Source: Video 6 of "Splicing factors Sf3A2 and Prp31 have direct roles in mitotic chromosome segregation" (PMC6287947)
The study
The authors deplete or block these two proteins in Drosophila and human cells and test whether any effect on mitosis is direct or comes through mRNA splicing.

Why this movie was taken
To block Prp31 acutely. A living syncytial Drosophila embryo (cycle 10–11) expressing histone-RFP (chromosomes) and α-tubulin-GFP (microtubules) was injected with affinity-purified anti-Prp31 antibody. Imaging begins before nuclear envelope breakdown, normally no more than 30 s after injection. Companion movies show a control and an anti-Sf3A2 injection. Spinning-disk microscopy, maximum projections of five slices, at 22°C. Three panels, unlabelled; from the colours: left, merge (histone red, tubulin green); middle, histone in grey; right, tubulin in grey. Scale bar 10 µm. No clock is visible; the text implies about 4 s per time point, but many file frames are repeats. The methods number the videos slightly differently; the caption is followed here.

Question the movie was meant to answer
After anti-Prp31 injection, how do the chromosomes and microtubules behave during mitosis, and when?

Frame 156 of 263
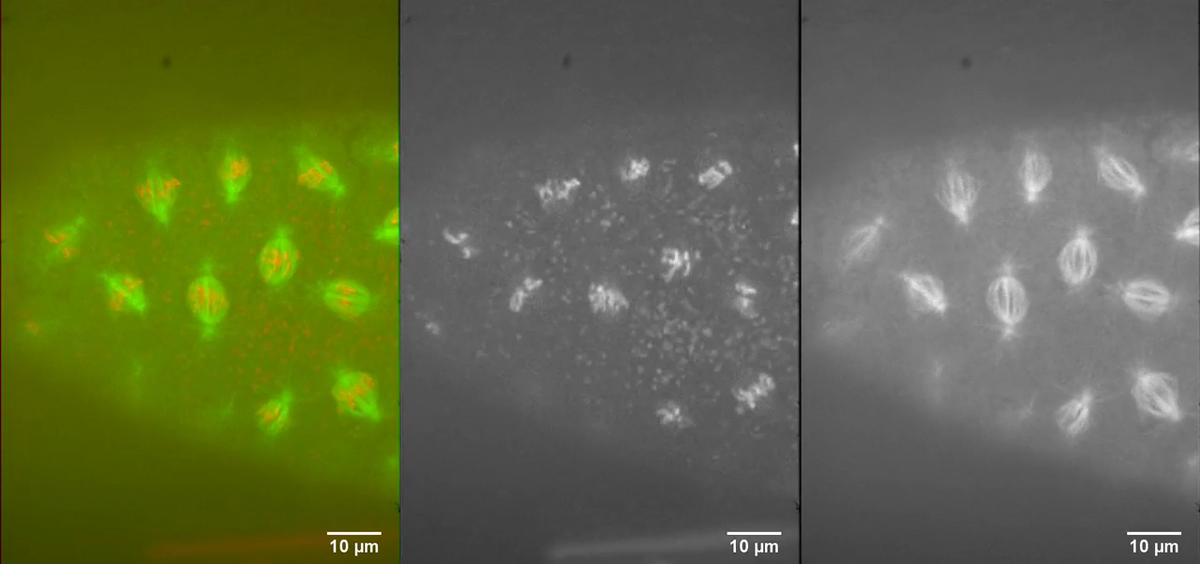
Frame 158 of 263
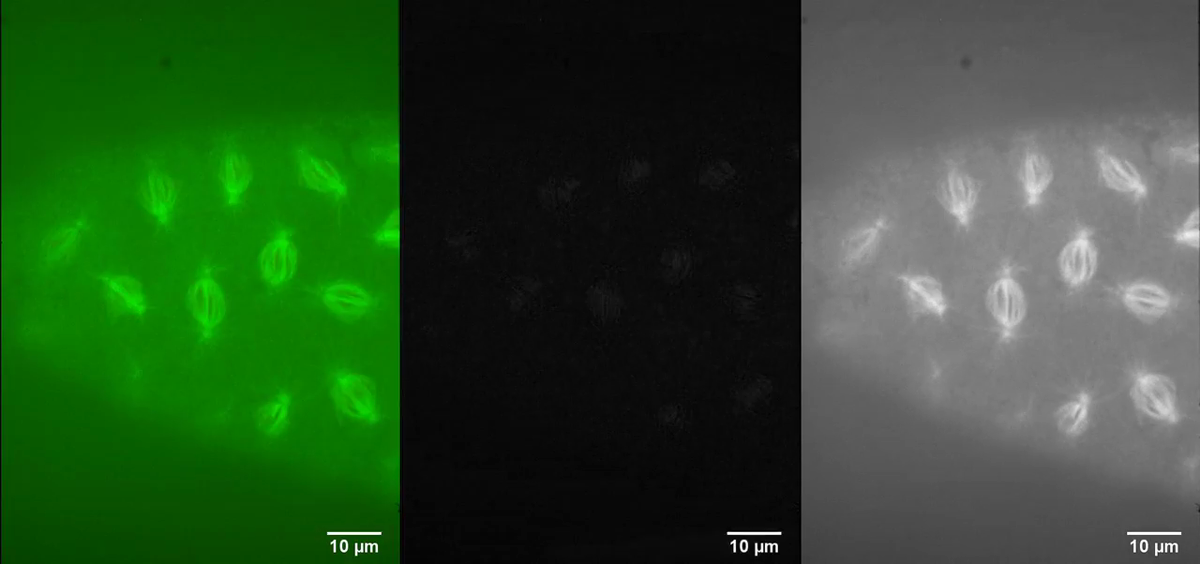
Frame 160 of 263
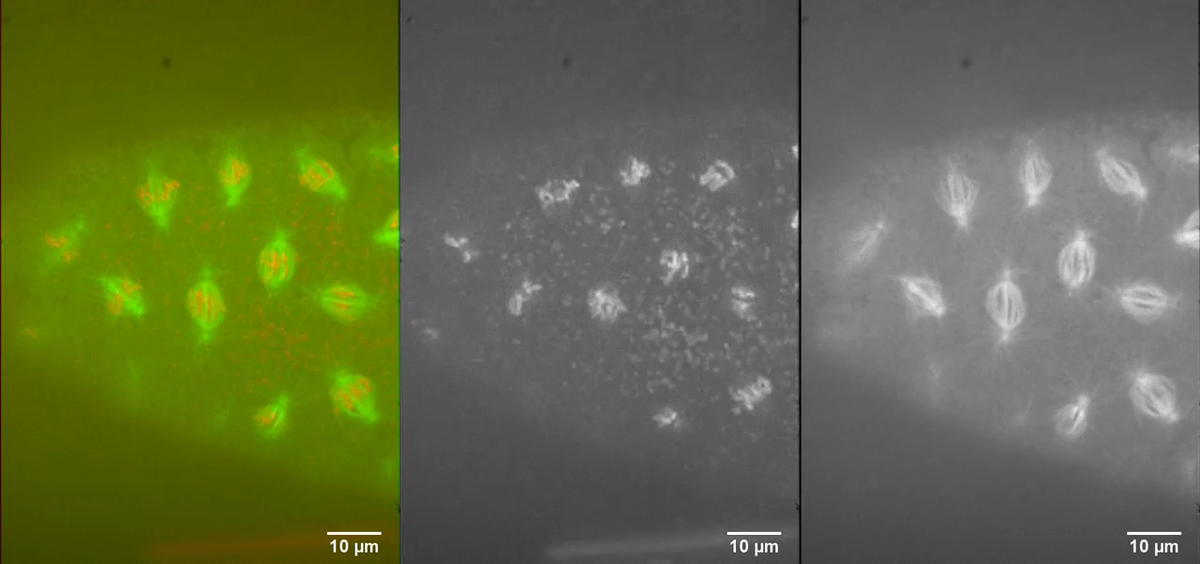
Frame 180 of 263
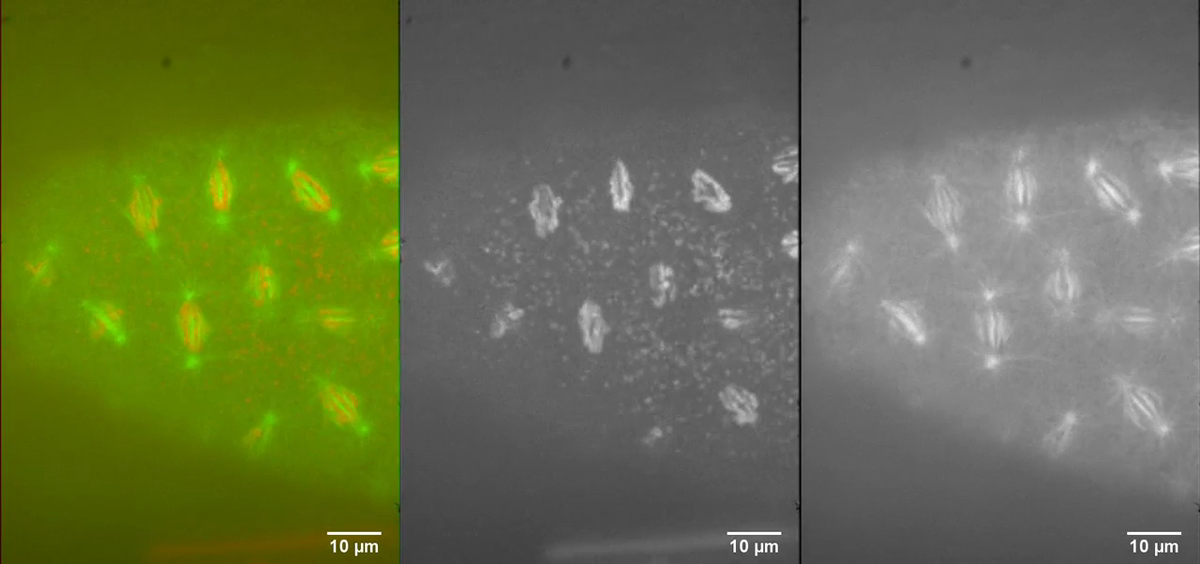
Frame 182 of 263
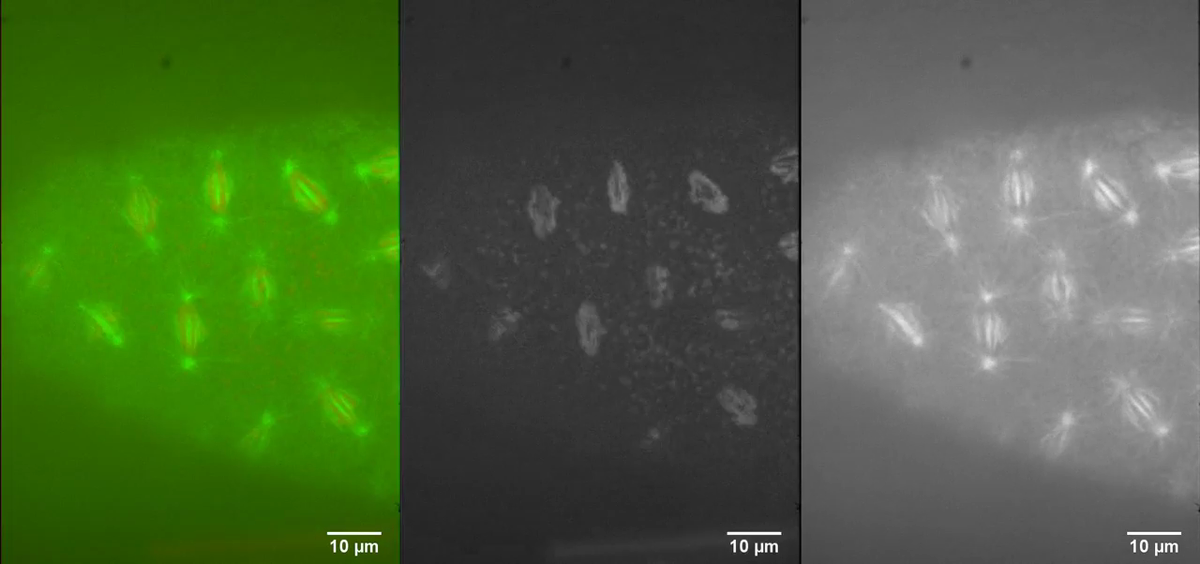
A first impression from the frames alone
Chromosomes undergo a slow, field-wide stretch along the spindle that stalls without producing two sister groups. Seen: after a long delay, histone-RFP masses across most of the field lengthen along the pole-to-pole axis within a few tens of frames. They plateau near frame 184 and are not parted into two groups. Known: anaphase normally parts the sisters within seconds to tens of seconds of onset. Inference: a shared cytoplasmic signal probably released all the nuclei together, but segregation failed. Either the sisters stay partly joined or tangled, or merotelic or lateral attachments stretch the arms while mitotic exit proceeds.

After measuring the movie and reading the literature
Chromosomes stretch slowly, stall and stay single
In this antibody-injected fly embryo, six tracked nuclei start to stretch their chromosomes apart almost together, more slowly per imaging step than in the control, but stop short and remain single masses, a failed segregation that the source paper already shows and describes.

When a syncytial fly embryo enters anaphase, its nuclei normally do so nearly together and sister chromatids move to opposite poles. In the control embryo, seven tracked histone masses lengthen from a median 3.5 µm to 12.3 µm in about ten time points, thin in the middle (mid/end ratio 0.30) and split.

In the embryo given anti-Prp31 antibody the process starts but does not finish. Six of six tracked nuclei lengthen, from a median 4.0 µm at frame 156 to 9.3-9.5 µm at frames 192-204, then stall; one reaches only 7.1 µm. The rate is 0.34 µm per time point against 1.04 in the control, without overlap. Onset is nearly shared (SD 2.7 file frames), as in the control (1.5). The middle never empties: the median mid/end ratio falls only to 0.73 and then recovers. Later, two nuclei shorten while blurring and three creep longer as chromatin decondenses, but masses remain single. Repeated frames and display jumps do not explain it. The first reader's observation stands, with a slightly later plateau.

The cause is untested. Early on, the strands form a hollow barrel much like control early anaphase, while spindle fibres leave the poles and shrink to midzone bundles. I infer that anaphase was triggered and that weak attachment on a short spindle left chromosomes unparted before exit. The paper's short spindles, and reduced Ndc80 in cultured cells, fit this. Residual cohesin, tangles or merotelic attachment are not excluded; no centromere or cohesin marker is present.

The other injected movies limit the claim. Video 7 stretches at near control speed, about 12-13 µm/min, yet makes bridged masses and some separated pairs, which favours linkage as much as slow pulling. Video 8 shows some dumbbells and pairs but no measured lengthening. Video 5 shows no axial stretch. Slowness is thus shown in one embryo only, and its clock is uncertain: figure labels match about 4 s per time point late in the file but about 2 s early, which would cut the threefold difference to about 1.5-fold.

The result is already in the paper. Its text describes complete failure of segregation and coalescence into one mass; Figure 4A shows this embryo at these stages and supplements 1 and 2 show the like in others. Similar failures follow condensin I or topoisomerase II loss. Only the time course is unplotted. I score it low.

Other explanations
1. Sisters stay joined by cohesin or DNA tangles and are stretched. For: no clear gap; dumbbells in Videos 7 and 8; fast stretch yet bridged masses in Video 7; similar published failures. Against: barrel-like strands as in control early anaphase; some nuclei in Videos 7 and 8 become separated pairs; nothing in the paper links these antibodies to cohesin or topoisomerase. Untested. About 27%.
2. Merotelic or lateral attachment stretches arms while exit proceeds. For: poor alignment, reduced Ndc80. Against: kinetochores are not visible; overlaps with the preferred account. Untested. About 14%.
3. Two separated groups overlapping in projection, or focus loss. For: five-slice projections, curved surface, two tracked nuclei blur late. Against: poles are visible in the plane, and the later masses are single. No 3D data. About 3%.
4. Display or repeated-frame artefact. Against: the rise is smooth across display jumps in 6 of 6 nuclei. Under 1%.

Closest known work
Nearest: PMC6287947 (source; opened), same movie and same failure. Left over: only the measured time course and rate of the stretch, from one embryo.
PMC5451211 (opened, passages): condensin I inactivation in syncytial Drosophila embryos gives a fused mass or very thick bridges at attempted anaphase. Same system and similar outcome; different cause, and centromeres there are stretched.
PMC2525683 (opened, passages): topoisomerase II loss in S2 cells gives centromere nondisjunction with cohesin degraded and mitotic exit. Same failure of segregation with exit; exit is timely there and delayed here. It cites topoisomerase II antibody injection in fly embryos with severe anaphase defects, a paper I did not open.
PMC2938479 and PMC4188515 (not opened; search text only): chromosomes stretched by residual or ectopic cohesin in anaphase, in yeast and Drosophila.

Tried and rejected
A first segmentation script printed nothing and seems to have failed part way; a faster tracker replaced it. The generic major-axis measure gives a flat trace in Videos 5 and 8; metaphase plates there are already about 7 µm wide, so it cannot show or exclude a modest stretch. In the control the tracker follows fewer nuclei after frame 98-100 because masses split, so later values were dropped. A firm speed in µm/min was rejected because the clock is uncertain. A general claim that the antibodies slow anaphase was rejected because Video 7 runs near control speed. 'Merge again' was dropped from the title because two separate groups were never seen.

